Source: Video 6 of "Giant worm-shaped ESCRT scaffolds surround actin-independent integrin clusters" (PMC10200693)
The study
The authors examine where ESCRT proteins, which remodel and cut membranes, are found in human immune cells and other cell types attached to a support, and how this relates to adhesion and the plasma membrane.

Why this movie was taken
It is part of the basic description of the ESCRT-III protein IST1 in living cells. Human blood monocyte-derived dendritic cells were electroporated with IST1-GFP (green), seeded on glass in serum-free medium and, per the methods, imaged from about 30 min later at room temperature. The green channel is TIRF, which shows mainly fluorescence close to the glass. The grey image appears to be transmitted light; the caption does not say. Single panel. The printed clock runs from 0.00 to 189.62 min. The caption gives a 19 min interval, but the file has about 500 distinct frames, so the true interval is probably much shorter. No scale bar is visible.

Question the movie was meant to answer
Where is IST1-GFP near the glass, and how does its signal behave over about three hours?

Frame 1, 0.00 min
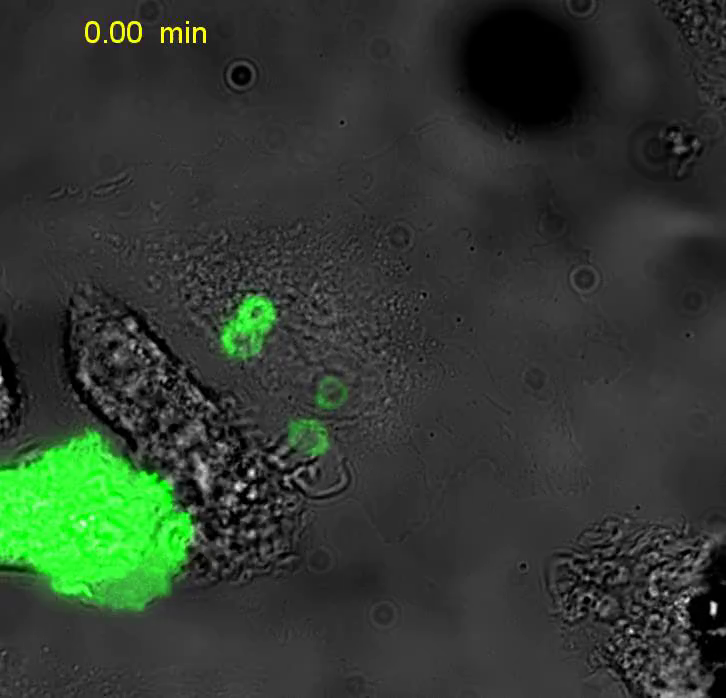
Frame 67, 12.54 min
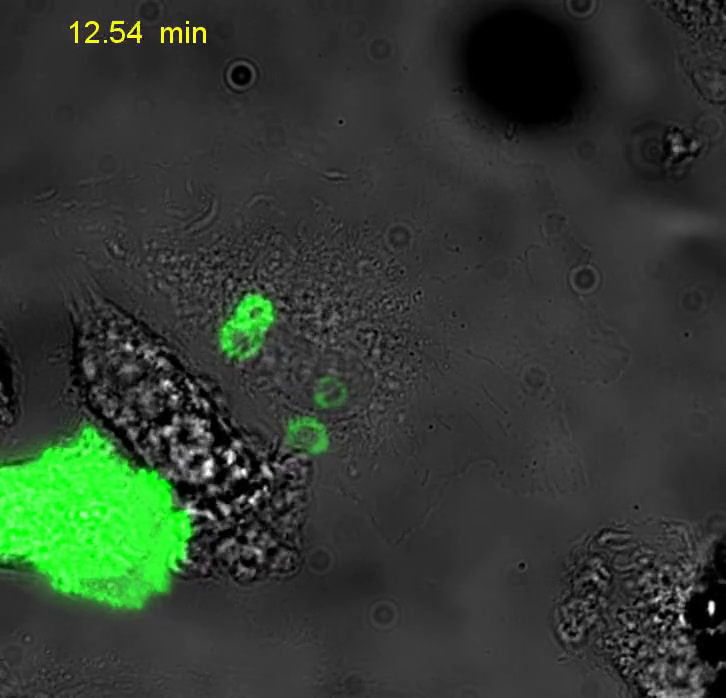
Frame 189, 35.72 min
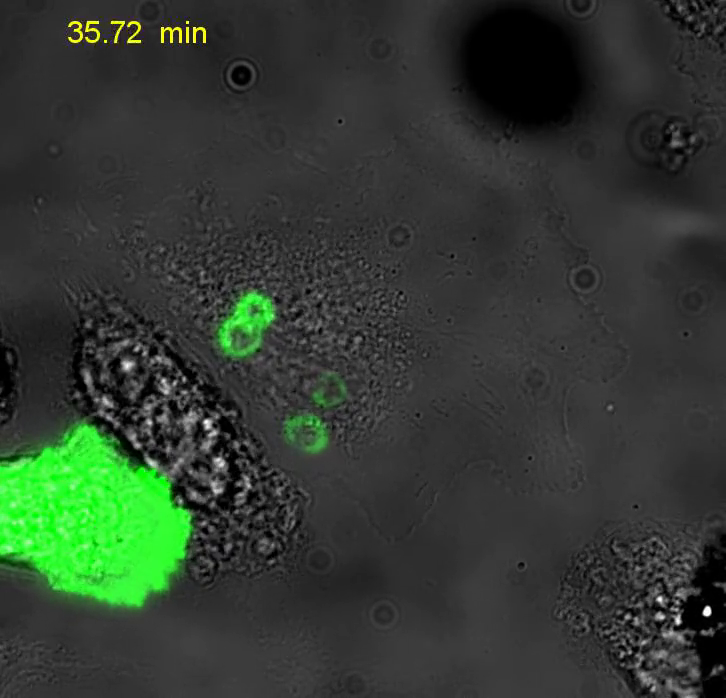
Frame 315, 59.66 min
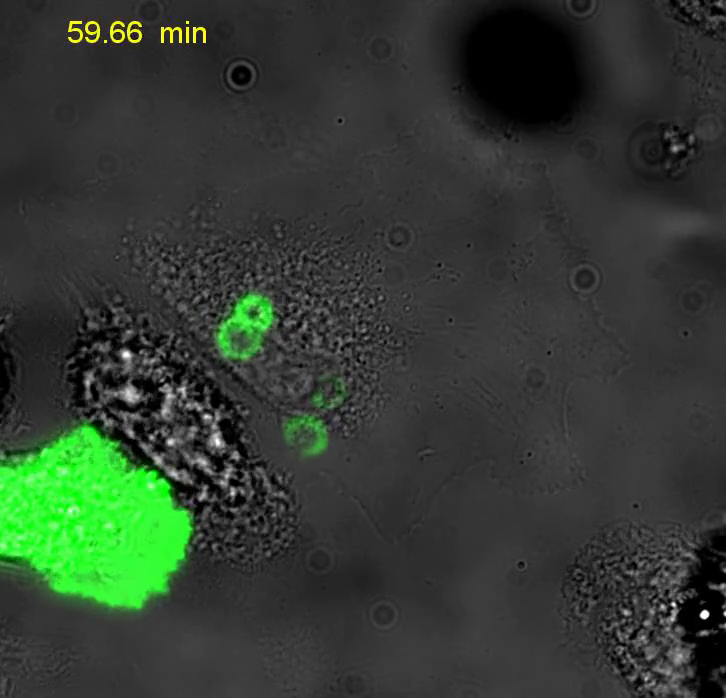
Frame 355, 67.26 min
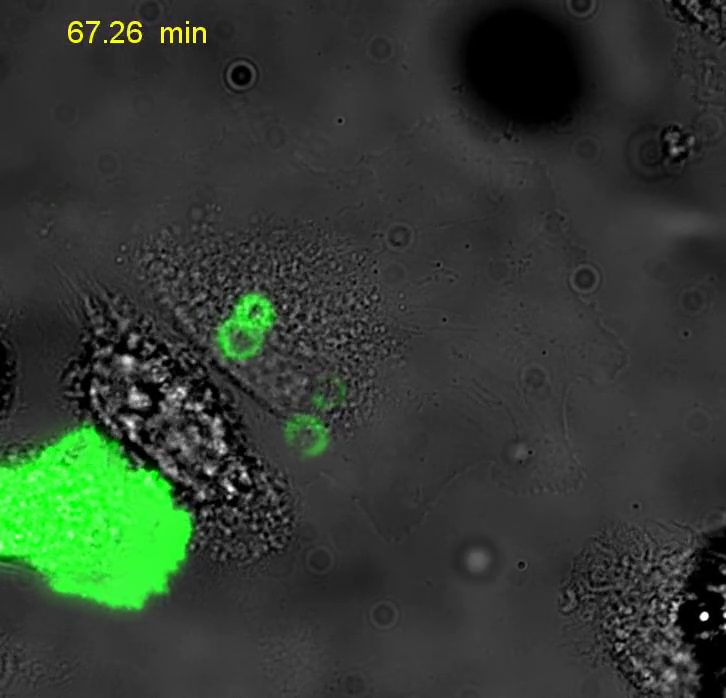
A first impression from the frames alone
IST1-GFP forms micron-scale hollow rings fixed at the glass for over three hours. Seen: all four patches are brighter at the rim from the first frame. They keep their mutual spacing to the end, through ruffling, nuclear withdrawal, contraction of the grainy cell and rounding of the adjacent cell. Apart from stage shifts they do not travel, fuse or split. Established: ESCRT-III assemblies at repair, budding or scission sites typically act over seconds to minutes, and endosomes usually move. Inference: these rings behave more like a stable scaffold at a lasting ventral contact, or a coat around a stationary compartment, than like a scission event. The rim pattern suggests IST1 marks the border of a domain, perhaps where tightly apposed membrane meets looser membrane.

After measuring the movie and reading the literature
Long-lived ESCRT rings at glass: already reported
Four micrometre-wide rings of the membrane-remodelling protein IST1 stay fixed to the glass under one dendritic cell for over three hours, which the authors already report from this movie, although only two keep a complete rim.

The main finding is already published from this movie. Tests that would settle its cause (photobleaching recovery, interference reflection, a membrane or integrin channel) cannot be run on one colour.

Dendritic cells seeded on glass without serum form hollow IST1-GFP patches where the cell touches the support. In this one cell there are four, about 3 µm across (scale estimated from Fig. 1D). The first reader read them as a lasting border rather than a cutting event.

All four stay in place. The distance from upper pair to lower ring changes by less than one pixel in 190 minutes, although the cell contracts. The jump at 67.6 minutes is a stage shift. All four are hollow from the start.

Only two of four keep a complete rim. The right ring falls to 54% coverage and the lower ring to 75%, at similar values for three cut-offs. In the right ring, sectors that began brighter vanish while dimmer ones remain, so even fading or display clipping does not explain it. The lower ring is a weaker case: it was already dim where it opened (r=0.79 between starting brightness and retention), and its surviving arc centroid shifts by about 5 px. Disassembly and lifting from the glass are both open. The two complete rings also dim somewhat.

In two shorter movies, patches appear within minutes of contact (V5) or hold position while the cell dies (V7). Neither shows clear rings or lasts hours.

The source paper cites this movie for immobility over about three hours, infers tight connection to the support, and suggests a scaffold role. Endogenous IST1 makes the same rings. Integrins and vesicle cargo can lie in the centres, and the structures stay on the glass after cold removal of the cells. A co-expressed empty fluorescent protein does not form rings, which meets much of the reader's refutation test, though GFP alone is not shown. This supports the border-and-contact reading in general. It does not show what these four rings enclose, nor that they are static polymers; the authors favour repair and shedding, and a later worm study found a long-lived ESCRT-III ring that exchanges slowly.

What remains beyond the paper is partial rim loss in two rings of one cell. Fig. 6C already shows mean size falling after one hour, and the Fig. 10E model already draws open rings. The finding is real in its main part and ordinary for this paper.

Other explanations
1. Fluorescent debris or overexpression aggregate: about 2%. For: immobile. Against: endogenous antibody-stained rings with other ESCRT proteins, local rim loss, and empty mCherry not forming rings. 
2. Coat of a stationary endosome or lysosome: about 3%. For: LAMP1 sometimes in ring centres. Against: thin flat structures on the plasma membrane, no EEA1. 
3. Optical hollow from membrane arching off the glass: about 2%. For: TIRF alone would give it. Against: hollow in epifluorescence and STED. 
4. For rim loss only: disassembly about 45%, lifting from the glass about 40%, bleaching or display clipping about 15%. Clipping is disfavoured in the right ring, where brighter sectors vanish and dimmer ones remain, but is weaker to exclude in the lower ring (r=0.79 with starting dimness).

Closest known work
Nearest: PMC10200693 (source, opened): same movie and same claim, with integrin, lipid, ESCRT and actin tests. Left as new: only that 2 of 4 rings lose part of their rim while fixed in place. 
PMC12798694 (opened): same laboratory, same giant rings, not found at the immune synapse; proposes repair and/or scaffolding. 
PMC13762749 (opened): long-lived ESCRT-III ring around large wounds in worm epidermis, with slow partial FRAP recovery (half-time about 20 min); different organism and damage, exchange measured. 
PMC4073282 (abstract only): ESCRT-III spirals after Vps4 depletion. 
PMC5665648 (abstract only): yeast endosomal ESCRT-III lasting 3-45 s. 
PMC10281525: commentary on the source, not available to open.

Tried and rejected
Automatic circle fit to the mid ring failed; replaced by a ray profile from its dark centre, which found full coverage. Free-standing marks were unreliable as stage references; ring-to-ring distances used instead. First grey-image test ran out of memory, rerun on a crop. Uniform fade or black-point offset as the cause of rim loss: rejected for the right ring, not fully for the lower ring. Right ring moving towards the lower ring: mostly a centroid effect of rim loss.

